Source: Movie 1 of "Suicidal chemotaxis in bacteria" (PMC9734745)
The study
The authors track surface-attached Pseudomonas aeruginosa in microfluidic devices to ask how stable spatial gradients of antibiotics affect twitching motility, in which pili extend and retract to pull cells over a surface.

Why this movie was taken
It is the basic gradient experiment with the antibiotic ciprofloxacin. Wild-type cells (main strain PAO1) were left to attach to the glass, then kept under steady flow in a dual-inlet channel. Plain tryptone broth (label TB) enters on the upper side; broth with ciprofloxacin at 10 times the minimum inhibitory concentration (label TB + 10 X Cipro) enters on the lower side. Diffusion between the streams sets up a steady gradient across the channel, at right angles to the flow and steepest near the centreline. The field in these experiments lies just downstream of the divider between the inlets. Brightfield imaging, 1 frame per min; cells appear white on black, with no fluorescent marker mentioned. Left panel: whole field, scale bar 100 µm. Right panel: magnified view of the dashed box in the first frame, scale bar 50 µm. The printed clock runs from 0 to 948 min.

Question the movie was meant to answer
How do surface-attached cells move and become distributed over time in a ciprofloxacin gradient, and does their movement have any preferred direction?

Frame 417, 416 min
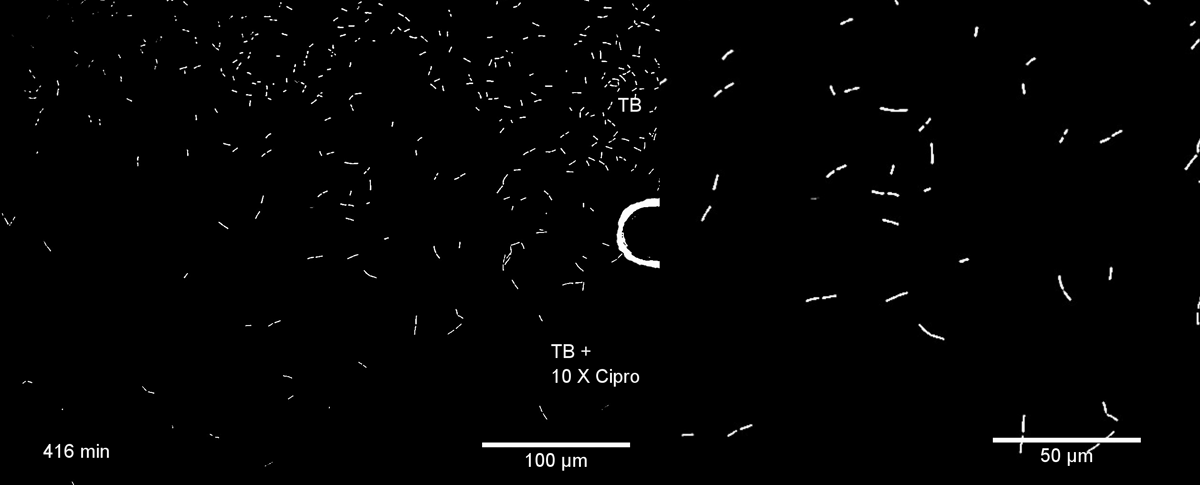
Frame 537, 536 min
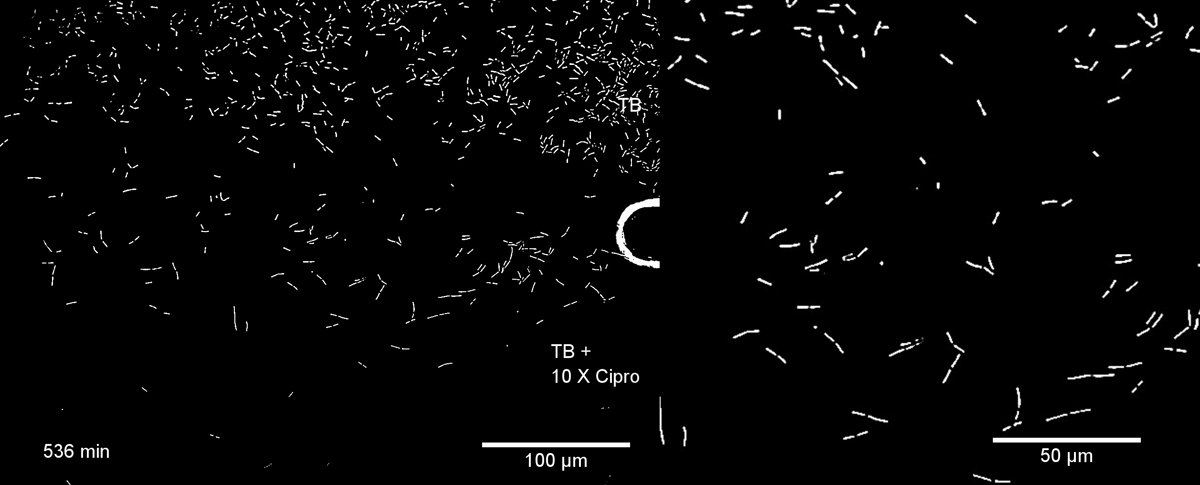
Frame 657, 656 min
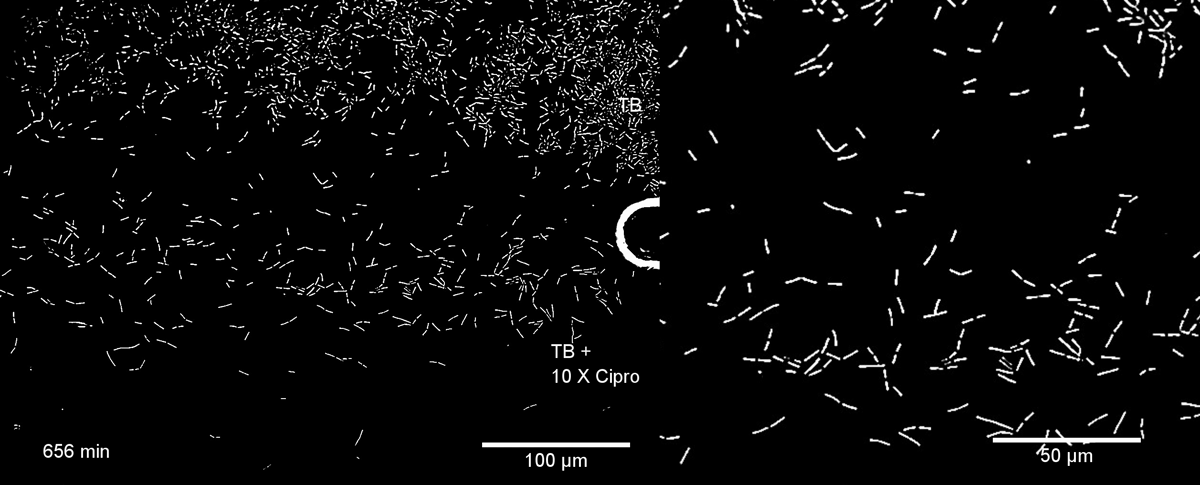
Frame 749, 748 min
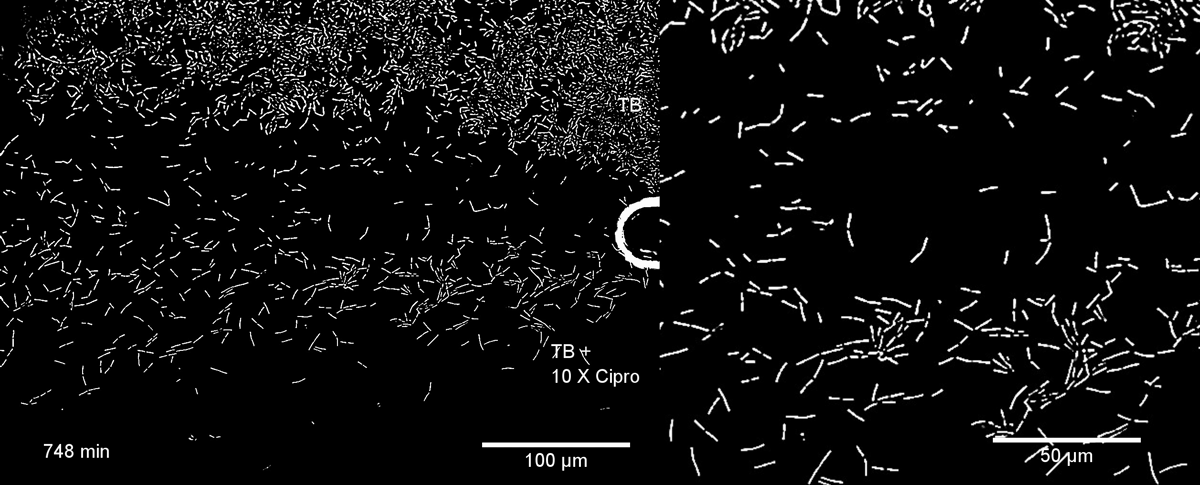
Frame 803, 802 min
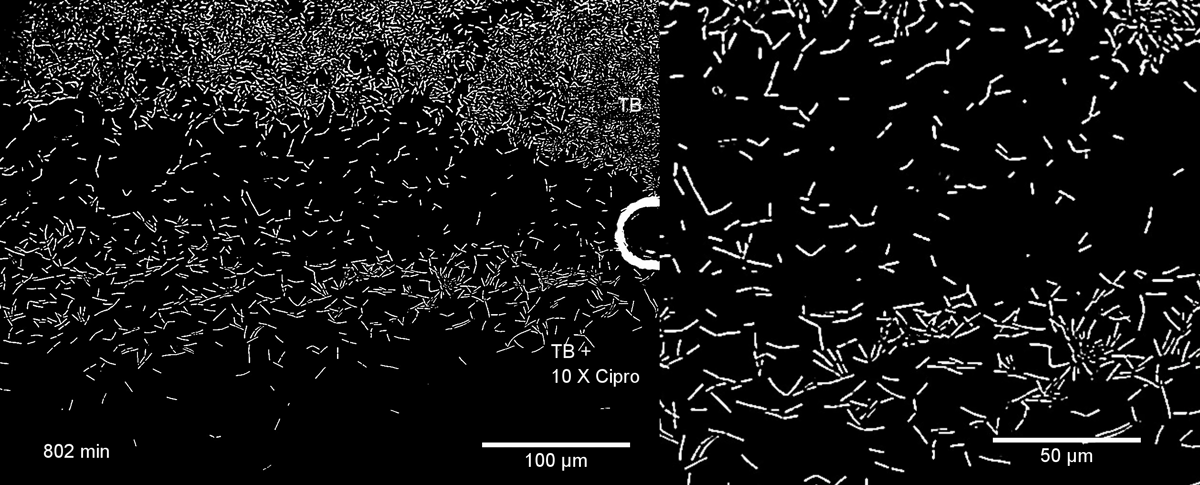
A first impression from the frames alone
Attached cells move up the ciprofloxacin gradient and build a second density peak inside the drug stream. Seen: a dense carpet, a sparser strip and a separate band about 15-50 µm into the drug stream (clear at 536, 802 and 948 min). In the notes, followed strip cells go toward the drug about five to twenty times as often as away, at about 0.2 µm/min. Known: growth inhibited by dose should give a density that falls steadily across the gradient. Inference: individual cells steer toward a harmful dose. They may sense the drug, a product of damaged cells, or a lack of something made or used by the carpet. This movie cannot separate these.

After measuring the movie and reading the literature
Attached bacteria crawl toward antibiotic and pile up
After several hours, surface-attached Pseudomonas cells crawl mostly toward the antibiotic side and a second crowd builds there, as the source paper already reports and plots; how much of that crowd crawled in and how much grew in place remains unsettled.

A bacterium in a drug gradient might be expected only to grow less the more drug it meets, so that a lawn thins steadily across the channel. This movie shows something else, and the first reader saw it correctly. By about 500 min there are two crowds with a gap between them. At 802 min the broth carpet covers about 21 % of the surface, the gap 3 % and a second band 14 %, mostly 20-40 µm inside the drug stream. 

The cells in the gap crawl toward the drug. Of 24 moving cells followed there for at least 30 min between 477 and 803 min, 23 ended nearer the drug and none further away; inside the band it was 82 against 34, and in the middle of the carpet, where stage drift would also show, 48 against 52. The behaviour has a late start. Before about 417 min there is no preference, and cells already deep in the drug tended to move out of it (9:23 and 6:17). 

The other movies mostly agree but set limits. Three strains in Movie 2 and the reporter strain in Movie 5 build a second crowd. In Movie 3 the complemented strain moves toward the drug about 2.7 times as often as away and makes only a shoulder. The pilG mutant makes no band, yet keeps a weaker bias (59:35 and 34:18), as the authors' own plot also suggests (Fig. S10). Because it also moves less, it cannot alone prove that steering makes the band. In Movie 4 cipro alone gave only a tail, and supernatant without any drug gave a central band. A band is therefore not by itself proof of attraction to a drug, and this movie cannot name the cue.

I tried to ask what the band is made of. It gained 418 objects; net crossing supplied about 108, and measured elongation predicted 221 by growth. But the same estimate predicted 230 in the carpet where only 123 appeared, so the split is unsettled. Landing was roughly balanced by loss.

The source paper reports the finding in full. Its text describes this second dense region in this very movie. Fig. 1 gives the bias, its delay and the drug-free control; Fig. 2 tests nutrients and cell products; Fig. S9 gives reversals; Fig. S11 plots the band and its absence in pilG. Those experiments, rather than the movie, favour the drug or its damage as the cue. The observation is real and already published by the authors; only the growth share is open, and weakly supported.

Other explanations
(1) Flow or stage drift, <2 %: flow is along x, and carpet cells drift 0.009 µm/min in y. 
(2) Band made only by local division or landing, about 3 %: net crossing is +108 (CI 54-170) and landing is balanced by loss. That growth adds more than arrival is possible: +221 against +108, but the growth method overshot its control twofold. 
(3) Repulsion by carpet products or nutrient depletion: main cause about 12 %, helper about 35 %. For: drug-free supernatant repels cells and makes a band (Movie 4); pilG leaves some bias. Against: Fig. 2A, B and S13. 
(4) A product of drug-damaged cells, about 10 %: the authors argue against it by modelling and the downstream fall in bias (Fig. 2G, S14-S15, S17). 
(5) Passive spreading from the crowded carpet, about 3 % as main cause: drift continues toward the denser band on its near flank, 0-15 µm, 81:40 and 70:24. It could explain part of the small residual bias in pilG (inference). 
(6) Trapping of cells in the band: may add to the peak; moving cells there still drift 0.095 µm/min, but 553 of 1800 ten-minute steps were below the movement cut-off.

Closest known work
PMC9734745 (opened; the source paper): same movie, same drift, same second band, same pilG comparison. Nothing in the finding is left as new. 
PMC10896506 (opened in part): twitching up gradients of a competitor's signals needs PilJ; a competitor rather than a drug. 
PMC11371657 (opened only around 'antibiotic' and 'toxi'; abstract seen): twitching cells sense gradients in space, with succinate; no drug-gradient result in the passages returned. 
PMC6910820 (abstract only): directed single-cell motility induced by S. aureus secretions. 
PMC4988597 (not opened; cited in PMC10896506): Oliveira 2016, pilG and reversals with DMSO.

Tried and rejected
Corrected from my first report: I had said pilG cells hardly drift, citing only the last window; with all late windows and the right centreline they keep a reduced bias (a check replaces a check, whose zones were about 21-25 µm off in Movies 3 and 2). I had also said that the pilG control shows migration is necessary; that is too strong. I had left out the early movement away from drug among deep cells. 
Other: flux from 10-min tracks gave inflow about 90, out about 32, replaced by line crossings. The area budget was dropped because thresholded cells widen late. PA14 and PAK tracking failed (78 and 4 steps). Profiles in a check include scale bars and were replaced. Frames after about 825 were not used for drift.

